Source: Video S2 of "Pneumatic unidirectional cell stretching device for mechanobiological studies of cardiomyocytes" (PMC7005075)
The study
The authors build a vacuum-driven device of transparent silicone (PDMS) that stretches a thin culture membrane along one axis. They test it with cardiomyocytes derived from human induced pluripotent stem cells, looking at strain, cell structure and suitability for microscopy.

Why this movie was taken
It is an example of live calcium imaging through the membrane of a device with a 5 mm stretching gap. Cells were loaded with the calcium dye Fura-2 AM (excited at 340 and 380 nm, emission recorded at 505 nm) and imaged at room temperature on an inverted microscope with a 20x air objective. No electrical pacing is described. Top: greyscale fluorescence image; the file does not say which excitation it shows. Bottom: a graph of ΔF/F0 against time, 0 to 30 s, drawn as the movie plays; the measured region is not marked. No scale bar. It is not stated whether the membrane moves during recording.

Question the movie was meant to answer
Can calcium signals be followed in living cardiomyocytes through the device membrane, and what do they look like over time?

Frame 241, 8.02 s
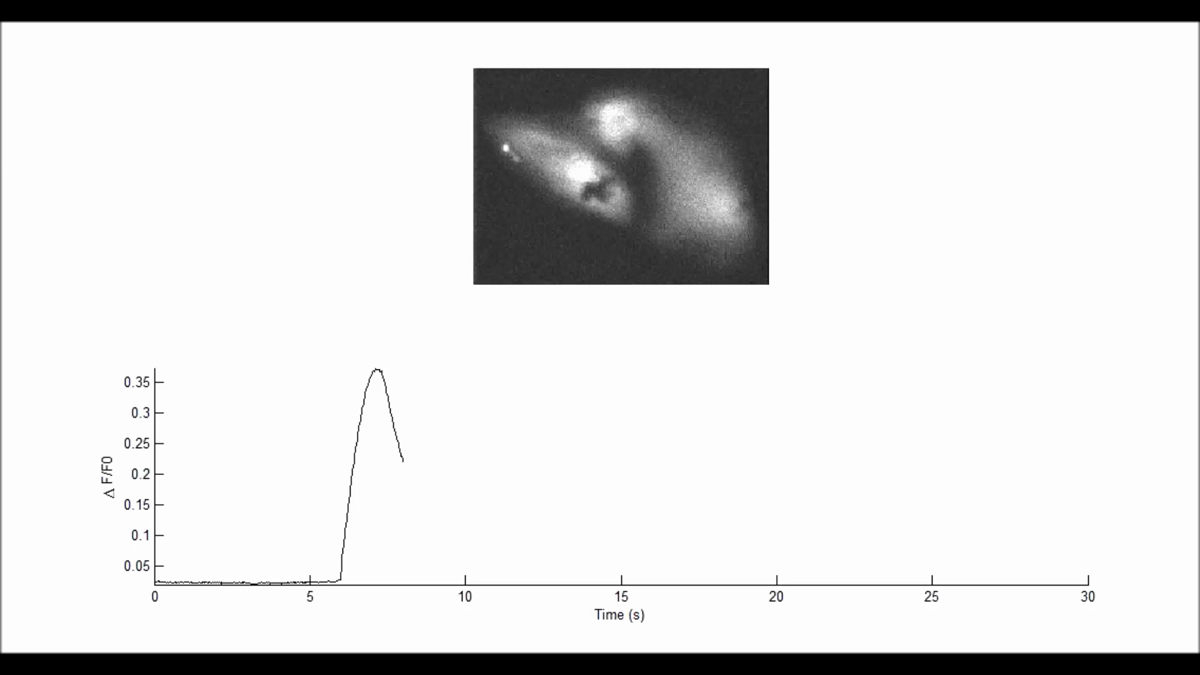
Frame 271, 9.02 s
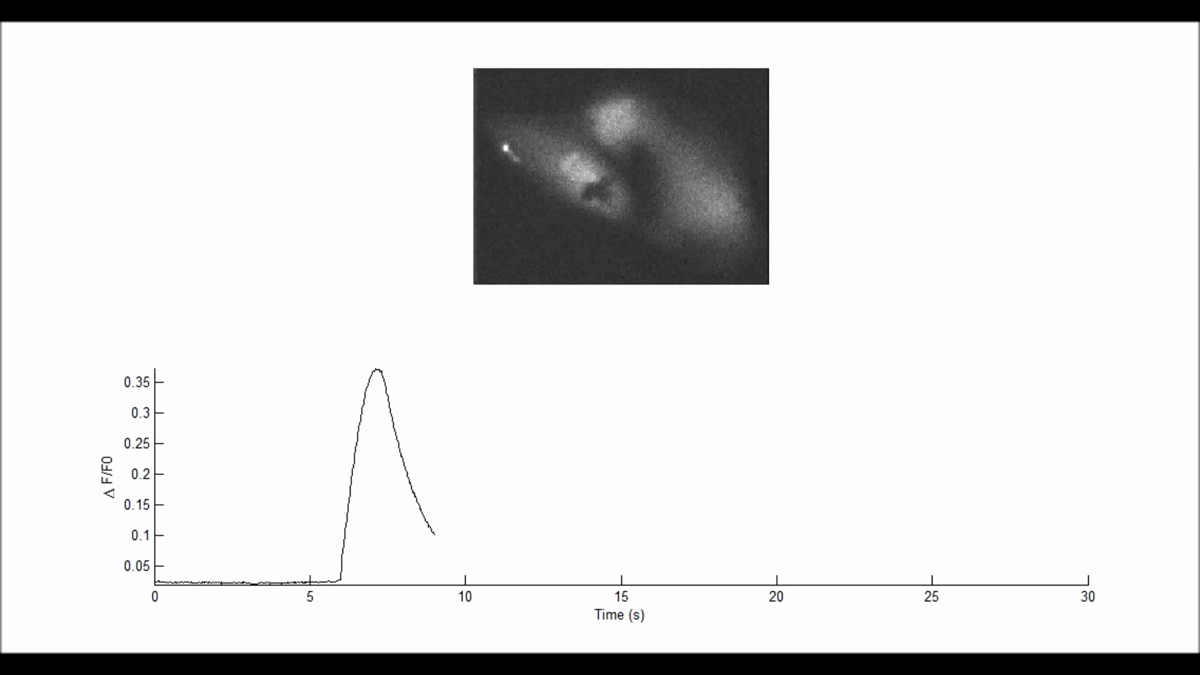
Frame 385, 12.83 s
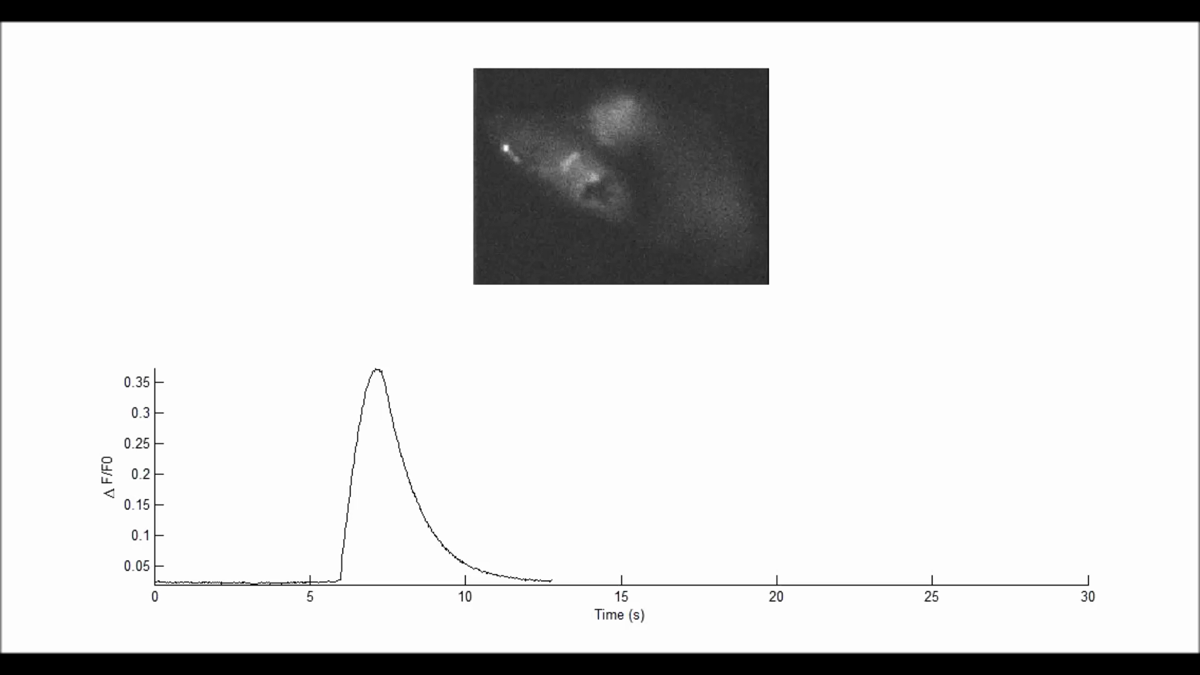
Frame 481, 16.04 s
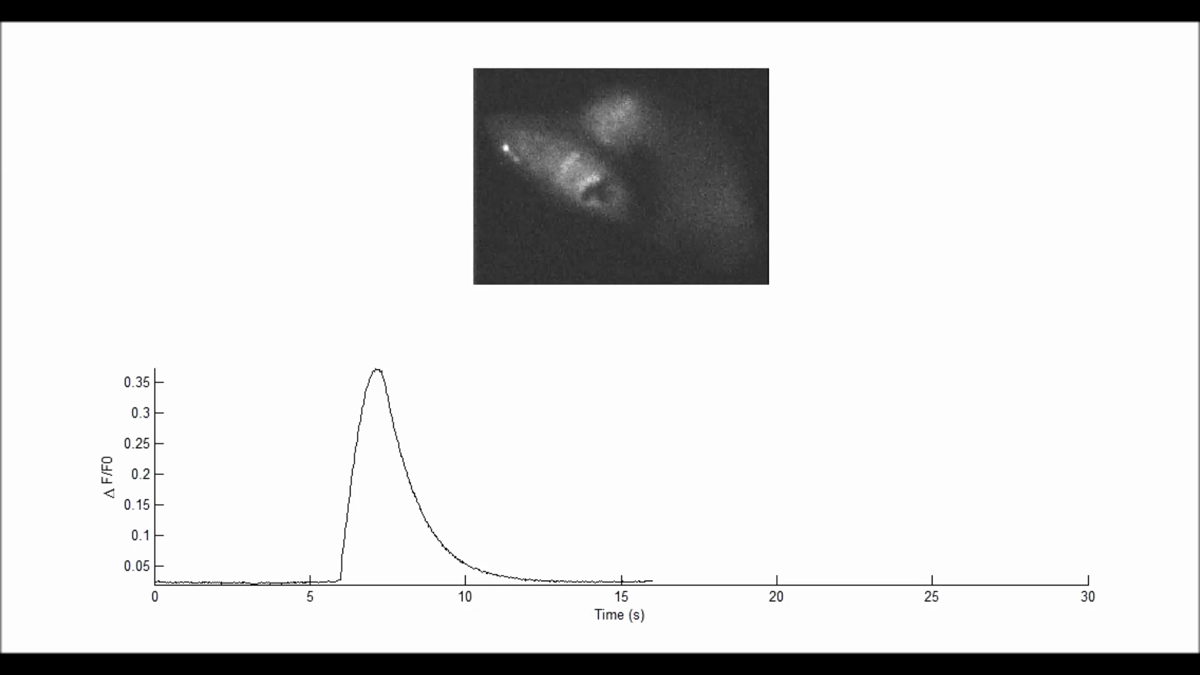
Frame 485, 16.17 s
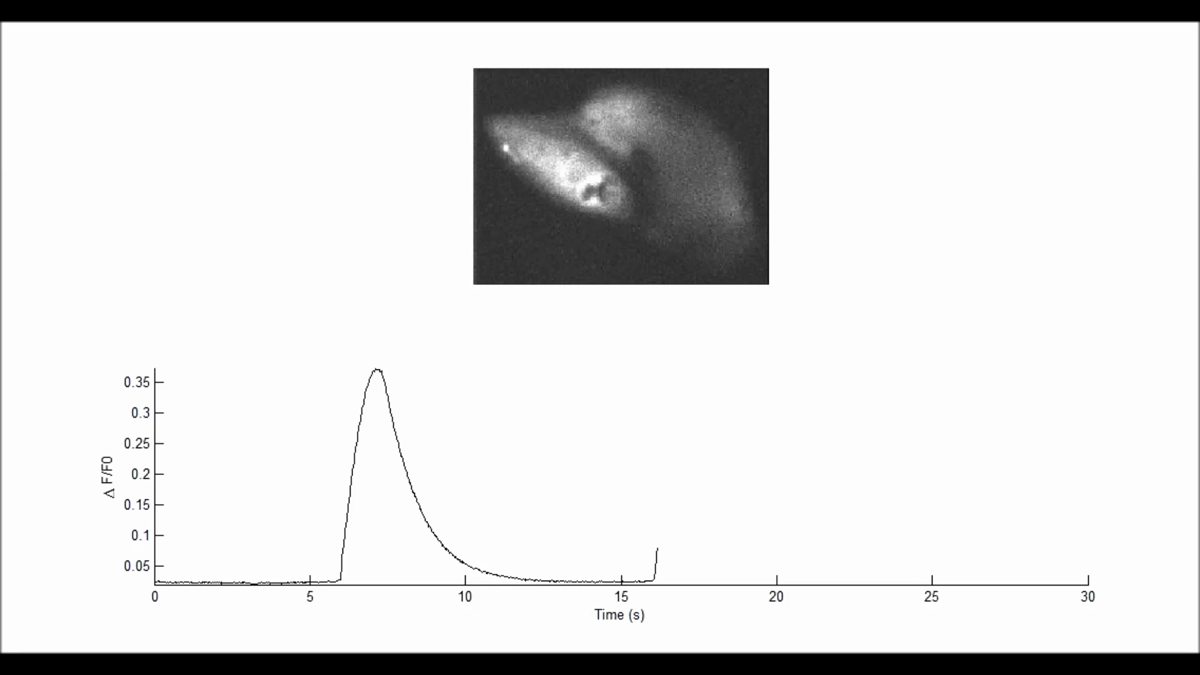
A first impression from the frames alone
One cell slows its calcium clearance between the first and second beats while its neighbour does not. Seen: at 19.58 s the spindle cell keeps clearly more signal than at the matching phase of the first cycle, and the third recovery is equally slow at 29.73 and 30.00 s. The arch repeats itself closely. A lamp or general temperature change should alter both. Inference: weaker SERCA or exchanger function, a leakier store, a prolonged action potential, or light damage in that cell. The change looks like a step after one beat, not a steady decline, which is unusual for simple rundown.

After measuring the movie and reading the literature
One heart cell clears calcium slower after beat one
In a small group of heart muscle cells beating together, the calcium signal of one spindle-shaped cell fell about 30% more slowly in the second beat than in the first, while its arch-shaped neighbour repeated almost exactly; the authors' own graph shows this but the text we read does not mention it, and its cause is untested.

The tests that would identify a cause (voltage, store release, sodium-calcium exchange, reduced light, more beats) cannot be run on this movie, and the other movie carries no calcium signal. The claim is therefore about one spindle cell and one arch neighbour, in two complete decays and part of a third.

The cells raise calcium together at about 6.0, 16.1 and 27.3 s. If each recovered identically, its decays would overlay. Those of the arch do; those of the spindle do not.

The main worry is overexposure, because the spindle's core clips at its peak. Using only pixels that never clip, the peak is the same in beats 1 and 2, yet the decay constant rises from 0.64 to 0.84 s, and the filmed part of beat 3 follows beat 2. The arch stays at 1.19-1.20 s. Stricter masks agree; 26 of 26 less-saturated spindle blocks slow by more than 10% against 0 of 61 in the arch. Blocks within a cell are not independent cells. A difference map stops at the spindle's edge, and background and position are steady.

Several results cut against the simple story. Including clipped pixels exaggerates the effect to 44%. The top region is ambiguous: its late tail lengthens in some fits, but its early decay does not, and it moves. Hole contrast in the spindle drifts. Its resting signal climbs progressively, so "one clean step" is not established. Beat 1 followed an unfilmed interval and may be the odd one.

The second decay resembles the first stretched by 1.22, better than the first delayed. I infer weaker net calcium removal, or more leak; a longer action potential is less favoured but not excluded. Light or dye stress is a plausible trigger, untested, and both cells shared the lamp.

The source paper supports the observation. Fig. 5b marks the spindle as ROI 1, and Fig. 5c shows its trace dropping below the arch trace in beat 1 but running on or above it in beats 2 and 3, with a raised resting level. The text read describes only successful imaging. The movie's own graph matches ROI 3, the unchanging arch.

The nearest other paper opened links calcium and action potential durations in such cells; others warn of phototoxicity. What remains new is a measurement of an already plotted, unremarked change in one cell, most likely ordinary calcium-handling instability.

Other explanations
1. Display saturation hiding a larger second peak: about 3%. For: core clips in 93-97% of pixels. Against: never-clipping pixels have equal peaks and slower decay; published ROI 1 peaks both about 0.53, read by eye.

2. Focus or movement: about 5%. For: hole contrast falls. Against: sub-pixel registration, whole-cell effect, equal peak, eroded mask unchanged.

3. Lamp, bleaching or temperature alone: under 3%. Against: arch and background constant.

4. Longer action potential in the spindle alone: about 20%. For: calcium and action potential durations correlate in such cells (PMC6078349). Against: a pure delay fits worse than a stretch. Voltage not recorded, so not excluded.

5. Beat-history effect (beat 1 after an unknown pause): about 20%, may overlap with weaker removal. For: intervals 10.1 and 11.2 s are irregular and the preceding one was not filmed. Against: the arch shared that history unchanged.

6. Dye nonlinearity or buffering with higher resting calcium: about 10% contribution. The image shows one unstated wavelength; display and graph relate slightly nonlinearly; no calibrated ratio.

7. Not confined to one cell (top region partly shares it): about 20%. For: long fit and some blocks. Against: its early decay is unchanged in all three beats and Fig. 5c ROI 2 shows no obvious slowing by eye.

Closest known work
NEAREST OPENED: PMC7005075 (source): same recording, effect plotted in Fig. 5c, not described in the passages read. What is left as new is only the measurement and the remark that one cell changes while its neighbour does not.

PMC6078349 (opened in passages): hiPSC-cardiomyocytes on a similar setup; calcium and action potential durations correlate, and a channel blocker prolongs both. Differs: drug-induced, voltage recorded, no spontaneous change in one of several neighbouring cells.

PMC9332902 (opened in passages): organic calcium dyes can be phototoxic and limit recording time. Differs: no slowing of one cell's decay.

PMC5754453 (opened in passages): calcium plus motion in hiPSC-cardiomyocytes; phototoxicity and bleaching should be considered. Differs: no such event in the passages read.

PMC11434618 (abstract only): cytokines impair store uptake. Differs: a treatment effect.

PMC2688131 (abstract only): frequency-dependent acceleration of relaxation. Differs: rat, rate-driven.

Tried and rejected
Saturation (three never-clipping or less-clipping masks; slowing persists, size shrinks from +44% to +31%). Pure delay (fits worse than stretch). Onset misalignment (arch overlays). Movement (under 0.5 px for the spindle). Lamp drift (background flat). Duplicate frames (none). Nuclear region only (left, middle and right all slow). Calling the top region a clean negative: withdrawn, it is ambiguous. Reading the effect from the movie's graph: that graph is ROI 3. One registration step failed in a check and was redone in a check. All ten literature searches found no match, by title and abstract only; absence from print is not shown.

